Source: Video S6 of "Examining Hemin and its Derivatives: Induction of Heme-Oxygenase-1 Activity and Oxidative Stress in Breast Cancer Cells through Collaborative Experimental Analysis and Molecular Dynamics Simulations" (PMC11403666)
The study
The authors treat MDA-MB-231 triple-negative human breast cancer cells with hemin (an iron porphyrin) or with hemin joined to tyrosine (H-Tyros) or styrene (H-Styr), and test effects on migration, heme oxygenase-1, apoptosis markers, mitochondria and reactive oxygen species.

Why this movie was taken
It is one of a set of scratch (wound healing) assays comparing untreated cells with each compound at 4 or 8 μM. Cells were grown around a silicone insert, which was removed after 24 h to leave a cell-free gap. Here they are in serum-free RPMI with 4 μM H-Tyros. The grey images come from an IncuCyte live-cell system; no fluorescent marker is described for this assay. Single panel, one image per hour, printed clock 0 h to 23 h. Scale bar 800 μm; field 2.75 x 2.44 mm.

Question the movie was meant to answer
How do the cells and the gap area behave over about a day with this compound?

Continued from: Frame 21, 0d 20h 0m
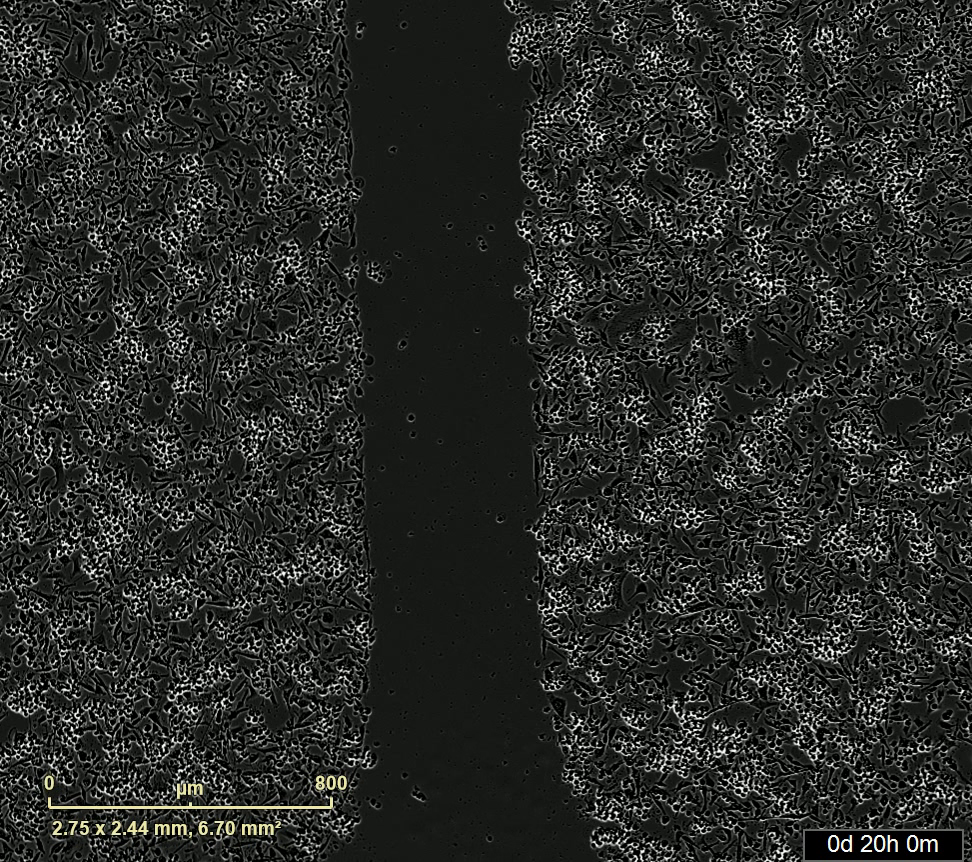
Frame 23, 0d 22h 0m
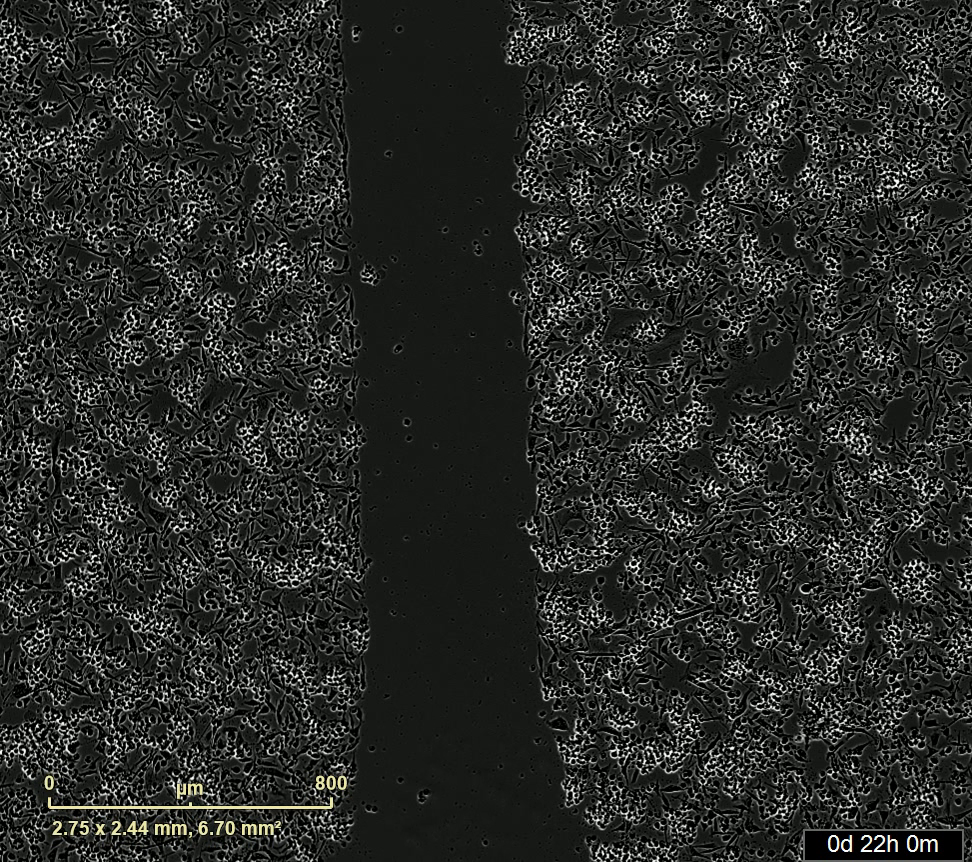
The edge cells still do not invade at 22 h. Allowing for a slight shift of the whole field, both margins hold to within about a cell and the gap stays about 450–490 μm wide. Exchange of weakly anchored cells continues: one round cell leaves the gap by 21 h, and another sits against the nearby margin by 22 h, possibly the same cell resettling. The stranded cluster stays put, without spreading.

Inside the sheet opposite that cluster, cells uncover more floor than at any earlier hour, with bare openings between the clumps in several places. The clumps themselves are no more pronounced than at 20 h, so the cells have shifted rather than become more cohesive. The elongated cells that reached across the long-bare patch withdraw or move aside, so it reopens and loses its lone round occupant. The smooth-rimmed hole narrows and turns angular as bordering cells move in, so its rounded shape was transient. Contraction probably pulls some cells off the floor while spindle cells keep crawling locally; drift of loose cells could contribute.

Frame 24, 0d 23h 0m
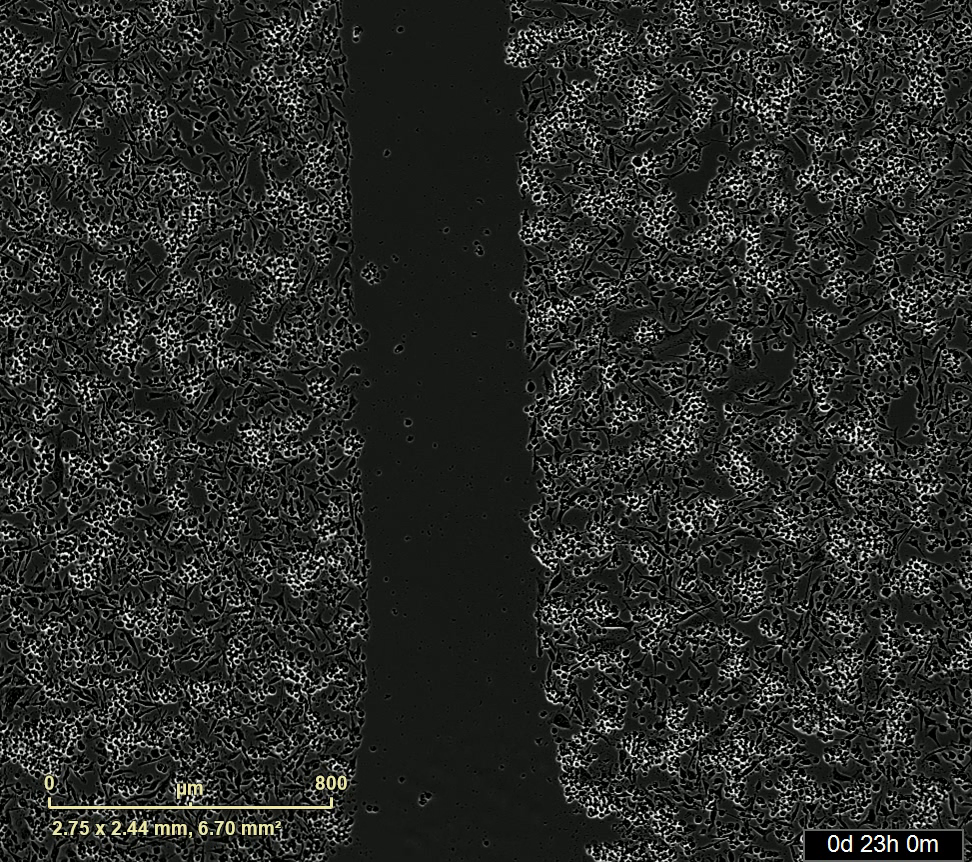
The edge cells finish the day without invading: at 23 h both margins lie within about a cell of their 22 h positions. The gap is still about 440–490 μm wide along most of its length, essentially its starting width, but its borders are far straighter, with thin cells lying along them. The stranded cluster and most single cells in the gap keep their places and stay round.

Inside the sheet facing that cluster, clumps regroup again, some into compact islands with bare floor beside them. Several flattened cells with multiple processes now stand out in one opening between clumps, and elongated cells reach into the long-bare patch, which narrows again. So its reopening at 22 h was another fluctuation.

Those spread cells probably still have working integrin adhesions and actin protrusion, so the failure looks more like absent directional spreading across the border than general paralysis. In the untreated movie the gap narrows from about 410 to 300 μm over the same hours, which suggests slower invasion here. But nearly all of that came from one margin; the other, also lined by lengthwise cells, barely moved. One well of each cannot separate H-Tyros from local differences in the edge or floor.

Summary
MDA-MB-231 cells normally enter free space by polarising: actin pushes a front outward, integrins anchor it and myosin pulls up the rear. Here that directed response never appeared. At 0 h a gap about 400–500 μm wide held scattered round cells between ragged margins. By 3 h many of these cells had gone, and by 6–9 h both margins were nearly straight, with thin cells lying lengthwise along them. From then to 23 h both margins stayed within a cell or two over most of their length. Clumps of round cells appeared abruptly at the edges, some lasting an hour or two and others many hours, probably by detaching and resettling. Only the widest end changed appreciably, narrowing by about 50 μm by 9 h and then fluctuating.

The sheets stayed active. Round cells, probably loosely attached, repeatedly regrouped above or between better-spread spindle cells. Elongated cells crossed bare patches at 20 h, withdrew by 22 h and returned by 23 h. Local traction and protrusion therefore probably persisted, without becoming directed invasion.

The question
The movie clearly answers the descriptive question: with 4 μM H-Tyros, the gap stays essentially open for 23 h. Its typical width is about 466 μm at 0 h and 472 μm at 23 h, with no crawling leaders. The cells still reshape and regroup, and the sheets show no widespread detachment or obvious fragmentation.

It only partly answers what the compound does. In the paper's untreated movie the gap narrows from about 410 to 300 μm, roughly a quarter, so cells here invade less. With 4 μM hemin it narrows by about an eighth. But nearly all the untreated closure comes from one margin while the other barely moves, and in the movie that file order assigns to 8 μM H-Tyros a ragged gap narrows somewhat, so no dose trend is evident. One well each cannot separate H-Tyros from differences in the gap floor or edge. Viability, heme oxygenase-1 and oxidative stress are not measured here. Replicate wells with matched starting gaps are needed.

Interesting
1. Edge cells elongate along the border instead of into the gap (6–23 h), and isolated cells on the gap floor stay round. The stationary margin of the untreated movie looks the same, so H-Tyros is not required. A line left by the insert, or a floor poor in matrix, could guide them; this is a guess. With 4 μM hemin a few spindle cells do spread on the gap floor, so a bare floor need not always prevent it. Coating the gap with fibronectin or collagen, with and without H-Tyros, would test it.

2. Round cells gather into more discrete clumps by 23 h than at 0 h, mostly within the first 16 h or so. The untreated sheets clump more strongly while one margin advances, so clumping is neither specific to H-Tyros nor sufficient to explain the stall. Cohesion or passive drift of loose cells could cause it. Myosin inhibition, gentle washing, adhesion staining and a viability dye could separate these.

3. Beside the long-bare patch, two broad granular bodies, with skirts up to roughly 200 μm across, carry round cells and remain recognisable from 0 to 23 h. One moves about 90 μm between 3 and 6 h as its skirt draws in. Their persistence and movement argue against an optical effect. They could be giant, possibly polyploid cells, or flattened cell groups. Nuclear and membrane staining at higher magnification would decide.

